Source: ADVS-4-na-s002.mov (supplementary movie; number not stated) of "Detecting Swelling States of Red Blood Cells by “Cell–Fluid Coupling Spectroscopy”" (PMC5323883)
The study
The authors hold single human red blood cells from a healthy adult in suspension with a holographic optical tweezer array, apply a periodic optical force, and use a nearby trapped bead to probe the fluid around the cell. Cells are in isotonic PBS-based medium or in media diluted with water to make them swell.

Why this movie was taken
It is an example of the shaking experiment. The paper mentions movies of isotonic and hypotonic cells; which medium this file shows is not labelled and is unsure. Microscope video (apparently bright field, 63x water objective), no fluorescent marker, single panel. The larger object is the red blood cell; the small round one is the detector bead (1.76 µm silica), held by a separate 532 nm beam about 2.5 µm from the cell. The cell is trapped by a line of three 1064 nm beams 3 µm apart; the line is rotated in three steps about the first beam, up to 50°, at 2.14 Hz. Recording was at 50 frames per second; playback speed is not stated. No scale bar or clock.

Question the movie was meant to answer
How do the cell and the nearby bead behave while the laser traps are moved periodically?

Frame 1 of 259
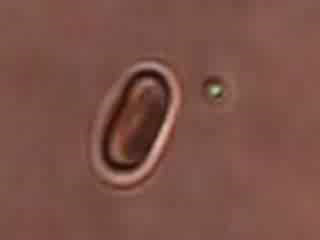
A single human red blood cell is held in suspension by light, with a silica bead parked beside it as a flow sensor. The cell has no nucleus or internal skeleton: it is a concentrated haemoglobin solution inside a lipid bilayer, which is backed by an elastic spectrin-actin network. Haemoglobin gives the cell a higher refractive index than the medium, so the focused beams pull it in. Discocytes in such traps are known to turn edge-on, and the elongated, round-ended outline here fits that side view. A healthy cell has more membrane than its volume needs, so it can bend and shear at nearly constant area. In diluted medium, water enters largely through aquaporin-1, using up that spare area and making the cell rounder and harder to deform.

Rotating the trap line will test how far the cell turns or bends, and whether its motion drives fluid strongly enough to move the bead. At this moment the cell lies tilted along its long axis, with a shallow dip in the flank away from the bead, possibly a remaining dimple or a bend from the traps. It looks fairly thick, but tilt could cause this, so the medium stays undecided. The bead sits clear of the membrane, near one end, so any coupling should pass through the fluid. One frame cannot show motion.

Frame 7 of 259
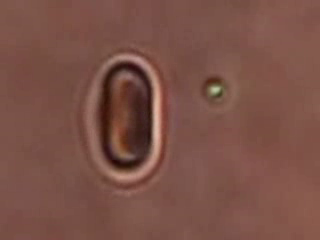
The red cell is being turned by its traps. After a brief hold it swings upright by about 23°, mostly within two frames, then only creeps into its new orientation. The end near the bead sweeps away from it while the far end shifts less than half as far the other way, so the cell turns about a point inside its body, roughly midway between its centre and the far end; the first beam of the trap line probably acts near there. A fast swing followed by slow settling fits an overdamped cell: at this scale inertia is negligible, so optical torque works against viscous drag until the haemoglobin-rich body is realigned with the beams.

Length and width barely change, so this is mainly whole-cell rotation. The flank dip flattens during the turn, which weakens the fixed-dimple reading. Probably the spectrin-backed membrane relaxed from a bend, though a roll out of plane could also hide it.

The bead shows no displacement clearly above its jitter in this single swing, so its own trap probably outweighs any flow-driven push here. The medium remains undecided.

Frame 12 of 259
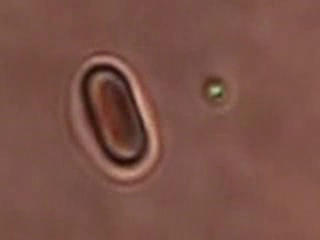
The red cell waits in the upright position, then its traps step again and turn it further the same way. Its orientation barely changes for about three frames. As the step begins, the whole cell first appears to be drawn sideways, away from the bead, before it turns. The end near the bead then sweeps away and the cell tilts roughly 20° by the last frame, still turning quickly, so it may not have reached its new alignment. The opposite end shifts a little the other way, again placing the pivot inside the cell.

Length and width stay close to before, so rotation dominates. The membrane does dip slightly in the bead-facing flank as the turn proceeds, opposite to the side of the first dip. A bend would explain this: the swept end, slowed by viscous drag, trails the pull of its trap, and the thin spectrin-backed shell yields. A discocyte dimple exposed by a small roll remains possible.

The bead shows no shift above its jitter during this single swing, so any flow-driven displacement is below what one swing reveals here.

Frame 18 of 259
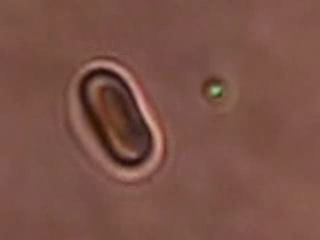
The red cell completes its second swing and settles, but now holds a distinct indentation. It turns only about another 5° in the same direction, within two frames, and then keeps nearly the same orientation to the end. This again fits an overdamped body stopping once the optical torque has fallen away.

The dip in the bead-facing flank deepens as the turn ends and persists while the cell is almost still. That weakens my earlier idea that drag on the moving end alone caused it, since a drag-driven bend should ease when motion stops. More likely the stationary beams hold the membrane and haemoglobin in an uneven shape, with the spectrin network strained against them, or a small roll has brought a discocyte dimple into profile. The opposite flank shows no clear matching bulge, so simple whole-cell bending is not established.

The bead remains in place, as expected while the cell is nearly still and drives little flow.

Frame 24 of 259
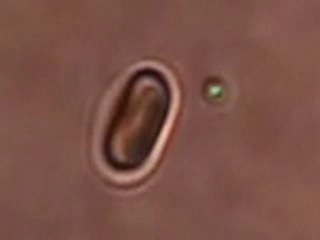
The traps have jumped back to the start of their cycle, and the red cell swings home through about 50° in one sweep. Most of this turn takes two to three frames, about 40-60 ms if these are the recorded frames, and about 8° of slow settling follow. The moving end blurs out mid-swing while the opposite end swings less and the other way, which strengthens the reading of a pivot inside the cell.

The dip in the bead-facing flank is gone once the outline sharpens, and a shallower one appears on the opposite flank, as in the first frame; it is deepest just after the sweep and eases over the next two or three frames. This reversibility argues for elastic deformation of the spectrin-backed membrane. Both times the dip lies on the trailing side, as drag on the swept end would produce, and the easing here fits a drag-driven bend; uneven trapping or roll remains possible.

As the returning end sweeps toward it, the bead moves away from the cell by roughly 50 nm for about a frame, then returns. This is probably the cell's flow working briefly against the bead's trap, though one event is only just above jitter.

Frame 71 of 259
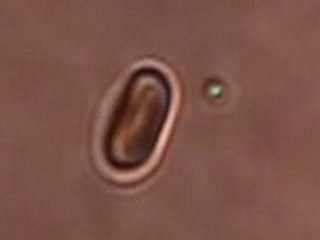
The red cell has come through about two more shaking cycles without lasting change. It again turns upright, waits, swings further and returns to its starting tilt, with the same length and width and a shallow dip in the flank away from the bead. No residual strain or drift shows, so the spectrin-backed membrane probably stores the deformation elastically and recovers within each cycle; two cycles are too few to test fatigue. The repeat takes about 23 frames, matching 2.14 Hz at 50 frames per second, which supports my earlier timing.

The bead-facing dip returns during the second swing, near mid-length, and persists as the cell settles at the far tilt. This phase-locking favours trap-driven bending over chance tumbling, but a repeatable roll could mimic it.

The bead is pushed away from the cell by about 40-50 nm in both large returns, just as the cell end sweeps toward it, and goes back once the cell slows. The repeat at the same phase makes viscous flow from the cell the likely cause, opposed by the bead's trap. The medium remains undecided.

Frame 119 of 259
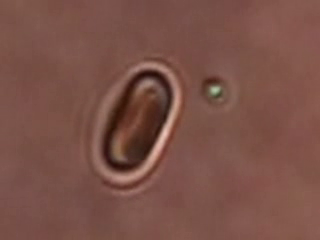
The red cell keeps following its traps without visible fatigue: after about two more shaking cycles, roughly five in all, it returns to the same tilt, length and width. The spectrin-backed membrane therefore still recovers elastically, with no obvious creep or drift out of the traps.

The latest cycle helps separate the causes of the bend. The bead-facing flank is nearly straight while the cell waits upright, its dip is faint just after the second swing, then deepens over the next few frames as rotation slows. Drag should be strongest during the swing, so this timing favours some uneven pulling by the stationary beams. Blur hides the mid-swing shape, and a small repeatable roll remains possible.

The cell looks thick, yet its indentation suggests it still has spare membrane and is not swollen to a sphere. This does not identify the medium. The bead is again nudged away by a few tens of nanometres in each large return and recovers within a few frames, so the cell's sweep probably reaches it through the fluid.

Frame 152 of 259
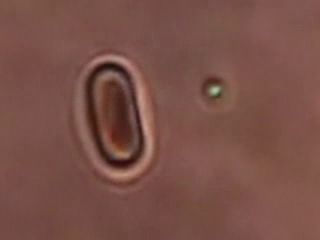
The red cell repeats its forced turning for about one and a half more cycles, and its tilt, length and width still match earlier cycles at the same phase. Its membrane and spectrin network therefore show no visible softening or lasting strain. The 50° return is mostly over within three frames, while the first, smaller step back to upright takes up to five. The bigger turn takes no longer, probably because optical torque grows with misalignment between beams and cell, as expected when viscous drag alone limits the motion.

The bead-facing flank is almost straight while the cell waits upright, but a shallow dip is already present now, early in the second swing. In the previous cycle it deepened once the far tilt was reached. Drag may therefore start the bend and the beams then hold it, though a repeatable roll is not excluded.

In this interval's one large return the bead again shifts away from the cell as the swept end approaches, by about 30 nm, then along the end's path before recovering, as a bead carried by local flow would. The medium stays undecided.

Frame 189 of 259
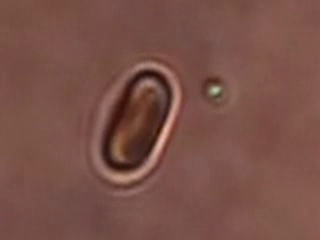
The red cell completes about one and a half more cycles, and its response is still elastic. One full cycle apart, it has the same starting tilt, length, width and shallow dip in the flank away from the bead, so after roughly eight cycles its spectrin-backed membrane shows no obvious cumulative strain.

The bead-facing flank is almost straight upright, dips as soon as the second swing gets under way, and in these two cycles does not clearly deepen as the turn slows. The dip does not need the halt to form, which supports drag starting the bend; where it persists at rest, the beams probably hold it. The 50° return takes about three frames, and by its end the opposite flank is already indented.

The bead-facing half of the cell looks darker at every tilt, most strongly upright and early in the second swing, and least just after the large return. Contrast here comes largely from refraction by haemoglobin, so either haemoglobin thickness shifts as the shell bends or the cell rolls slightly; roll remains a serious alternative.

The bead is pushed away by roughly 50-60 nm in both large returns and then drawn back by its trap. The medium stays undecided.

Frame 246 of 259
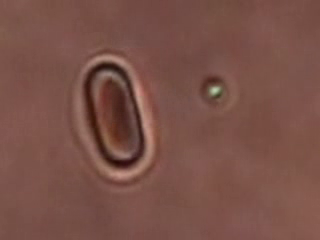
The red cell still recovers well after about two and a half more cycles, roughly ten in all. Its tilt, length, width and faint bead-facing dip match those one cycle earlier at the same phase, and its starting tilt and opposite-flank dip match those two cycles earlier. About five seconds of shaking has therefore left no obvious lasting strain in the spectrin-backed membrane, though longer fatigue is untested.

The large return is mostly over in three frames, and the cell then turns another 6-7° slowly. This slow tail fits optical torque weakening as the cell realigns against viscous drag. The opposite flank is flattest at the starting tilt and bulges again upright, while the bead-facing dip at the far tilt is shallow in these cycles. The beams probably hold a bend that drag begins, by an amount that varies from cycle to cycle.

The internal shading also repeats with phase, which fits bending or a regular roll. In both large returns the bead again moves away from the cell and then along the swept end's path, recovering over about four frames. The coupling has not faded. The medium stays undecided.

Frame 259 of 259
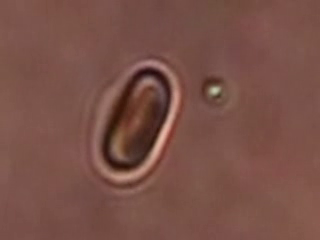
The red cell finishes its second swing and then returns to its starting tilt, completing roughly eleven cycles with its elongated shape intact. It turns about 12° further, slows at the far tilt, then covers most of the return within two to three frames, leaving a final creep of about 8°. The swept end blurs as the return begins, and the opposite end shifts the other way, supporting a pivot inside the cell.

The bead-facing flank flattens into a very shallow dip while the cell is nearly still, shallower than in the first cycle, fills out on the return, and gives way to a flattened opposite flank. The spectrin-backed membrane is therefore probably bent by drag, held by the beams and elastically reversed, although a phase-locked roll would look similar and could explain the variable depth.

As the swept end approaches, the bead moves about 60 nm away from the cell for a frame, then drifts along the end's path and starts back. This repeats every earlier large return, so fluid coupling is the likely reading, with the bead's trap limiting it. The cell is not swollen to a sphere, but the medium stays undecided.

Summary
A single human red cell, a haemoglobin-filled membrane backed by elastic spectrin-actin, is turned by three light traps that pull on its high refractive index. Assuming frames are shown as recorded (50 per second), it completes about eleven cycles in 5.2 s, each about 0.47 s and matching 2.14 Hz. In the first cycle it swings upright by about 23° (by 0.12 s), waits, swings roughly 25° further and settles (by 0.34 s), then returns through about 50° (by 0.46 s). Each swing is fast and ends in a slow creep, as expected when optical torque works against viscous drag with negligible inertia.

The cell mostly rotates as a whole, about a point inside it midway between its centre and one end. It also indents slightly: the bead-facing flank during the second swing and at the far tilt, the opposite flank after the return. Drag probably starts this bend and the beams help hold it. Length, width and tilt recover each cycle, so the membrane shows no obvious softening, but the dip's depth varies and is among the shallowest in the last cycle.

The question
The movie answers this well for motion. The cell follows the stepped traps by rotating, with a small reversible change of outline. Frames 1-24 show one full cycle; frames 1, 71, 189 and 259 show the same starting posture recovered, and frame 18 shows the indented far tilt. Whether the indentation is true bending or a regular roll is not settled.

The bead responds, but barely visibly. In all eleven large returns it is pushed away from the cell as the swept end rushes toward it, by about 40 nm on average with peaks of 50-80 nm (bead outline as scale), then carried along the end's path and recovered over about four frames. Averaged over cycles, it is also drawn slightly toward the cell as the end leaves in the second swing. The direction follows the cell, and the paper's other shaking movie shows the same pattern, so fluid coupling is the likely cause; crosstalk from the moving beams is not excluded. The bead's trap keeps the motion tiny. The medium cannot be identified: the cell is not a sphere, but partial swelling remains possible.

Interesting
1. The bead moves with the fastest sweep and hardly with the slower steps. The repeat is certain, hydrodynamic coupling likely. Repeating the trap motion without a cell would reveal any optical crosstalk, and moving the bead away would show how the flow decays.

2. The indentation switches flanks with trap position. The bead-facing dip forms within the second swing and, on average, stays until the return, over about 0.1 s; the opposite dip is deepest just after the return and eases within a few frames. Drag may dominate the second and holding beams the first, or the cell may roll. Internal shading also changes with phase: the bead-facing half is always darker, most upright and early in the second swing, least just after the return. Stepping the traps at different speeds with long holds, with three-dimensional or quantitative phase imaging, would separate these.

3. The outline recovers through eleven cycles, suggesting mainly elastic deformation. Confidence is moderate, because five seconds is short and the dip's cycle-to-cycle variation could hide small strains. Shaking for thousands of cycles, in isotonic and diluted media and with spectrin cross-linked by diamide, would test fatigue and the skeleton's role.

